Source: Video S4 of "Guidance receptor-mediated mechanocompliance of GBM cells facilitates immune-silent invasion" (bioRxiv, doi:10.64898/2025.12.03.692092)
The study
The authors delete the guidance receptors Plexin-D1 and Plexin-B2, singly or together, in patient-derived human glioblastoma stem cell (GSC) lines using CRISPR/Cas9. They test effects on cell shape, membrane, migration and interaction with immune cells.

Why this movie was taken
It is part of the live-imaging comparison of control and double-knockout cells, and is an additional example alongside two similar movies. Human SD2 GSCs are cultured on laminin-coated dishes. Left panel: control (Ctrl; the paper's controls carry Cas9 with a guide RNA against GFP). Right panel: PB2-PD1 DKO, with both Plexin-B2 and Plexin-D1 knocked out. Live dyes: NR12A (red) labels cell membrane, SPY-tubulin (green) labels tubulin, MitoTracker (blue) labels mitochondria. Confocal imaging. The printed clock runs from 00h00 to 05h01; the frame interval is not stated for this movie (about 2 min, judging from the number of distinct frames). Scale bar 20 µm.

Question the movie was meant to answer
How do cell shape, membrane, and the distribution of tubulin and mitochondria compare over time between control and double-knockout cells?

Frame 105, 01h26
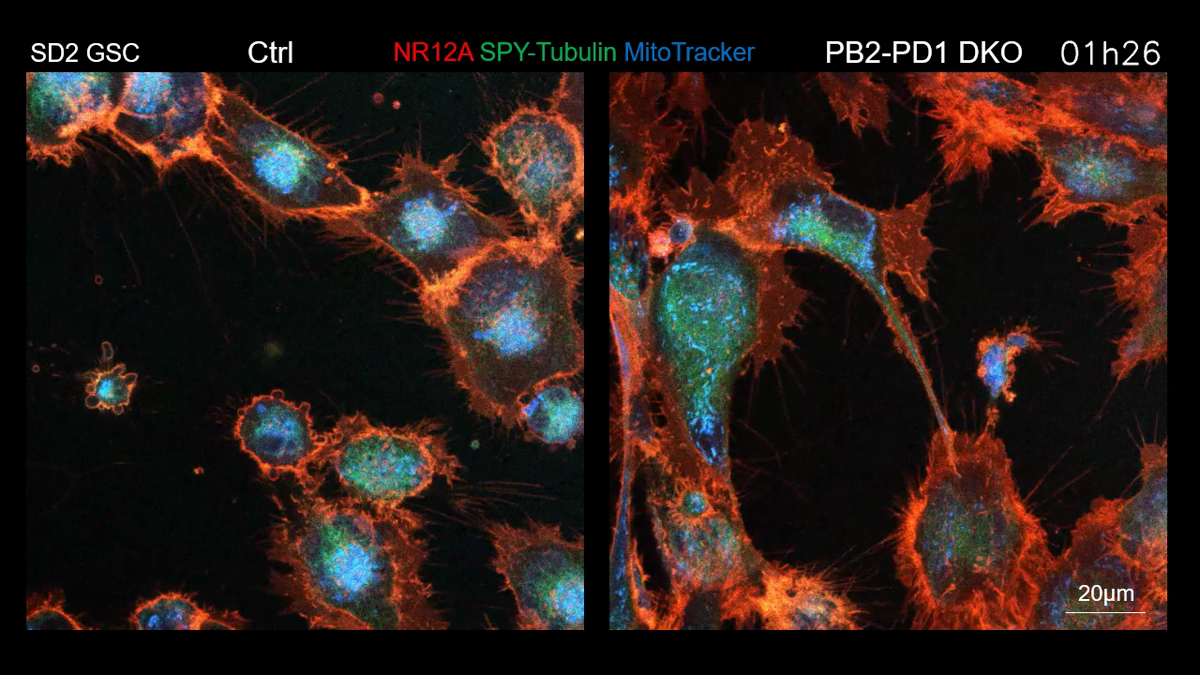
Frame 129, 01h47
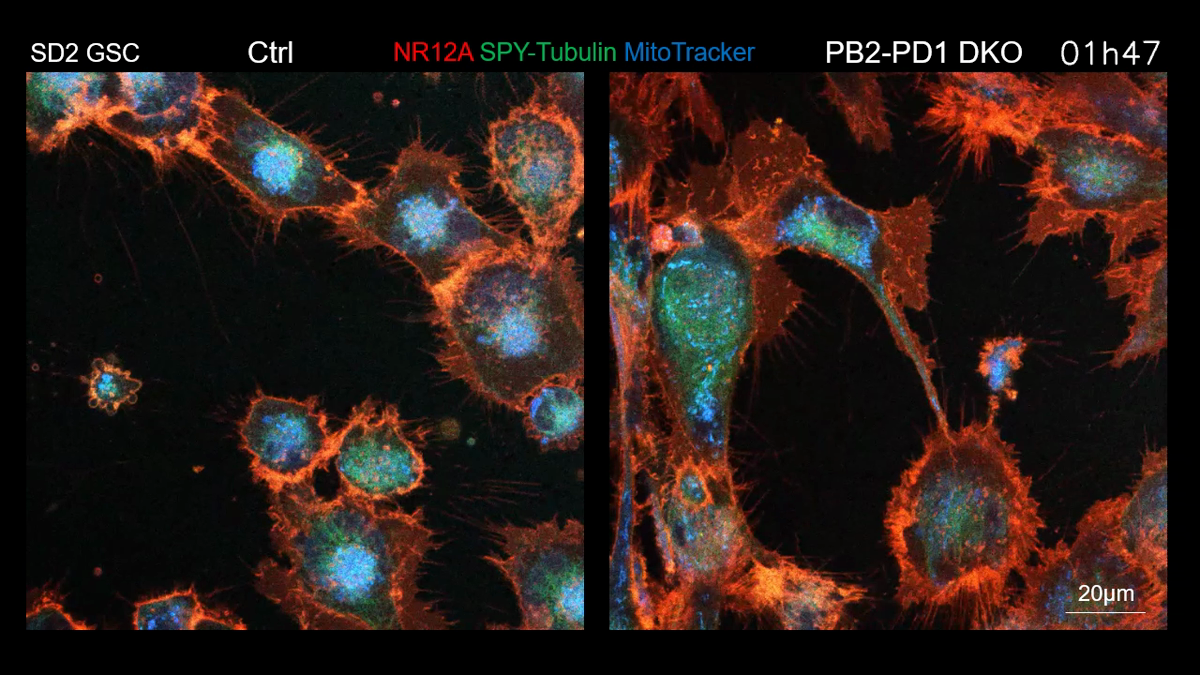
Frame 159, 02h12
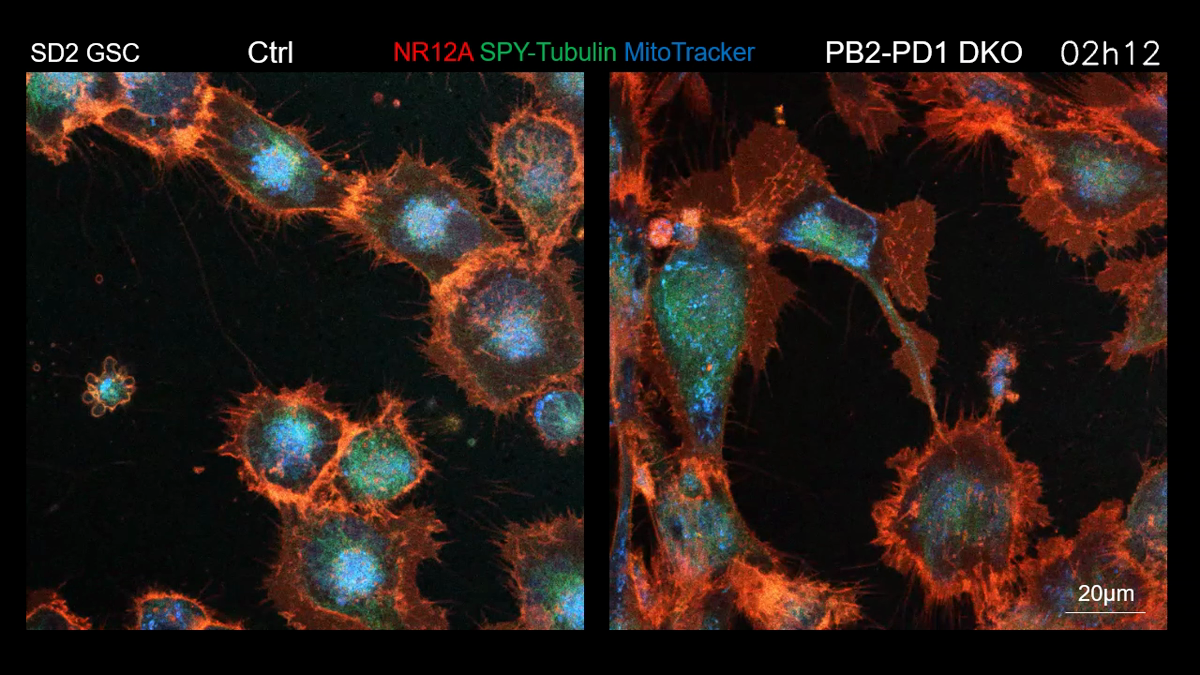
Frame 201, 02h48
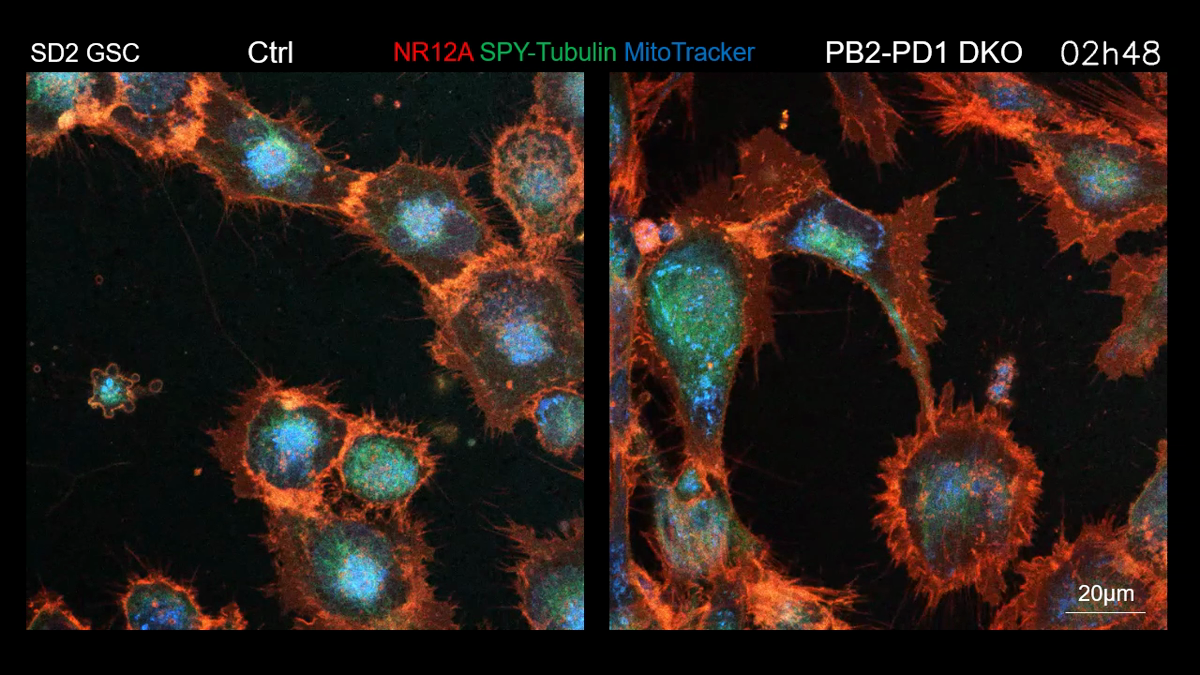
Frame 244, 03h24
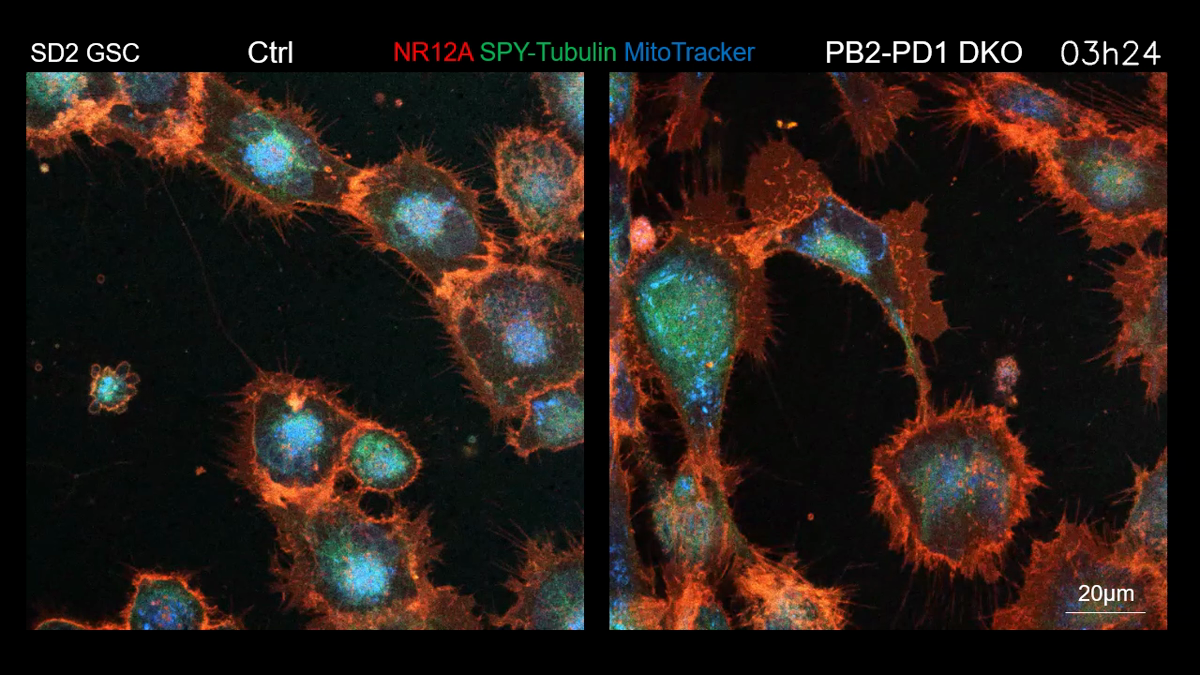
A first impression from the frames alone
Mitochondria leave the process long before its membrane lets go. Seen: the farthest mitochondria sit nearly still until about 01h36, then move back to the cell-body base by about 03h35 (about 25 µm, roughly 0.2 µm/min by my earlier measurement). The membrane tip stays attached, and a side lamella grows on the same shaft. No mitochondrion is seen crossing into the neighbour. Known: motor-driven mitochondrial runs are usually far faster. Inference: the inner core (microtubules plus organelles) retreats as a unit, uncoupled from cortex and adhesion, or the tip loses its mitochondrial anchors. Organelle clearance may therefore come before shortening of the process, which is clear only after about 03h00.

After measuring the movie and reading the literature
Mitochondria back out of a slowly retracting process
In one knockout glioblastoma cell, mitochondria creep back towards the cell body over about two hours, faster than the attached tip recedes, while the process is already thinning and shortening and tubulin stays visible beyond them.

What could not be tested comes first. The idea that mitochondria and microtubules retreat as one core needs marked tubulin, which this movie lacks; whether mitochondria only leave focus needs z-stacks; and the control panel has no comparable process, so nothing here can be tied to plexin loss. The main result rests on one process.

In that process the movement is real. The farthest mitochondrion waits near the contact until about 1.3-1.5 h, then creeps 27.7 µm towards the soma in 112 min, 0.25 µm/min, and nearly stops. The track is bright and unbroken. The tip is still attached at 5 h.

The membrane is changing too. The shaft thinned from about 8.6 to 2.5 µm near its end before these last mitochondria left, and the bulk of the shaft mitochondria retreated from the first image. The tip receded about 10 µm between 1.4 and 2.5 h, and nucleus-to-tip distance fell from about 70 to 58 µm. So exit does not precede shortening. These tip positions are by hand or eye, since two automatic detectors failed. One stretch supports the first reader: from about 2.5 to 3.2 h the finger end barely moves while mitochondria continue back.

Nor do the mitochondria move as a rigid block. Distal ones travel far, proximal ones little, and they cluster. Tubulin signal lies beyond the last mitochondrion from about 2.4 h, most clearly at 3.4-3.7 h. The excess is weaker at other times and early tubulin is dim near the tip, so partial tubulin retreat is not excluded.

Two of three processes examined show a mitochondria-poor end: this one and, less certainly, a second tail in the field. The third, in Video S5, keeps its mitochondria at the membrane end before and after detaching. S3 is uninformative.

The paper reports mitochondria and tubulin in these processes, mitochondria-filled withdrawal and no exchange, and still images in Fig. S3; I found no statement of order. The nearest opened paper describes slow bulk retraction of docked mitochondria in axons; microtubule flow at similar speeds is known in neurites. What remains new is small: mitochondria outpacing an anchored tip in one glioblastoma process. Gradual withdrawal of contents during slow retraction is the best reading (about 60%); its driving force is inference.

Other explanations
1. Microtubules and organelles retreat as one unit (about 15%). Deciding test, photoactivated or speckle-labelled tubulin, cannot be run: bulk dye does not show lattice motion. For: the speed is within 0.23-0.61 µm/min reported for microtubule retrograde flow (PMC9635824). Against: corrected tubulin ends about 5-11 µm from the hand-placed contact at 3.1-4.8 h, mitochondria at about 17-21 µm; uncorrected green/red 3-10 µm beyond the last mitochondrion is 0.91-0.95 at 3.4-3.7 h versus about 0.42 at the tip; mitochondria converge instead of keeping their spacing. Going the other way: that ratio is weaker at other times (0.52-0.62 at 2.0-3.1 h, 0.63 after 4.4 h), and before 1.4 h the dim tubulin edge lay 6-18 µm behind the tip, short of or level with the mitochondria. Some retreat of tubulin is not excluded.
2. Loss of mitochondrial anchors and slow return along remaining microtubules (about 20%). For: tubulin beyond the mitochondria. Against: smooth slow motion with no fast runs, though 5 min sampling would miss them.
3. Focus, bleaching or dye loss (about 4%). Against: bright continuous track; soma 99.5th percentile 156-188, 144 late. No z-stack, so not fully closed.
4. Transfer to the neighbour (about 1%): the tracks run to the donor soma.

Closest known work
Nearest: PMC5544698 (opened at passages), docked mitochondria in chick sensory axons. 9 of 39 sequences retracted, at -6 µm/h; nocodazole gives bulk distal retraction of docked mitochondria with a distance-dependent velocity profile. Same: slow soma-ward movement, larger distally (about 15 µm/h here). Left as new: a glioblastoma process, with mitochondria outpacing a tip that stays attached; 1 process.
PMC9635824 (opened at passages): dynein-driven microtubule retrograde flow in neurites, 0.53 µm/min and 0.23 in the axon, also without retraction. Same speed range; measured on microtubules, not mitochondria.
PMC9635826 (opened at passages): collective microtubule-network movement, retrograde flow coinciding with Kinesin-1 exit; no mitochondria in the passages read.
PMC12916726 and PMC13082123, opened at passages: mitochondria in glioblastoma TMs; no exit order seen.
PMC6874589 (opened at passages): mitochondria-rich stem-cell protrusions that retract on reactivation; no exit order seen.
PMC13231156, PMC8282675 (abstract openings only): mitochondrial transfer between cells.

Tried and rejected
- Automatic contact detection failed twice: the first ran to the end of its search line from about 1 h, the second gave gaps and jumps of tens of px. Neither is used; tip positions are by hand and by eye on a grid.
- Focus or bleaching, and drift: unlikely.
- The automatic mitochondrial track before 1.3 h jumps between dim spots; its 11.2 µm net value is not used. Tracks of middle and proximal mitochondria may swap as they merge.
- Tubulin unmixing (slope 0.54) may remove real tubulin at mitochondria, so segments without mitochondria and raw ratios are used.
- Shaft width at y=310-340 after about 1.6 h (lamella) and arc lengths after about 4 h (arbitrary end point) are not used.
- S5 as a plain repeat: rejected; mitochondria form the membrane end.

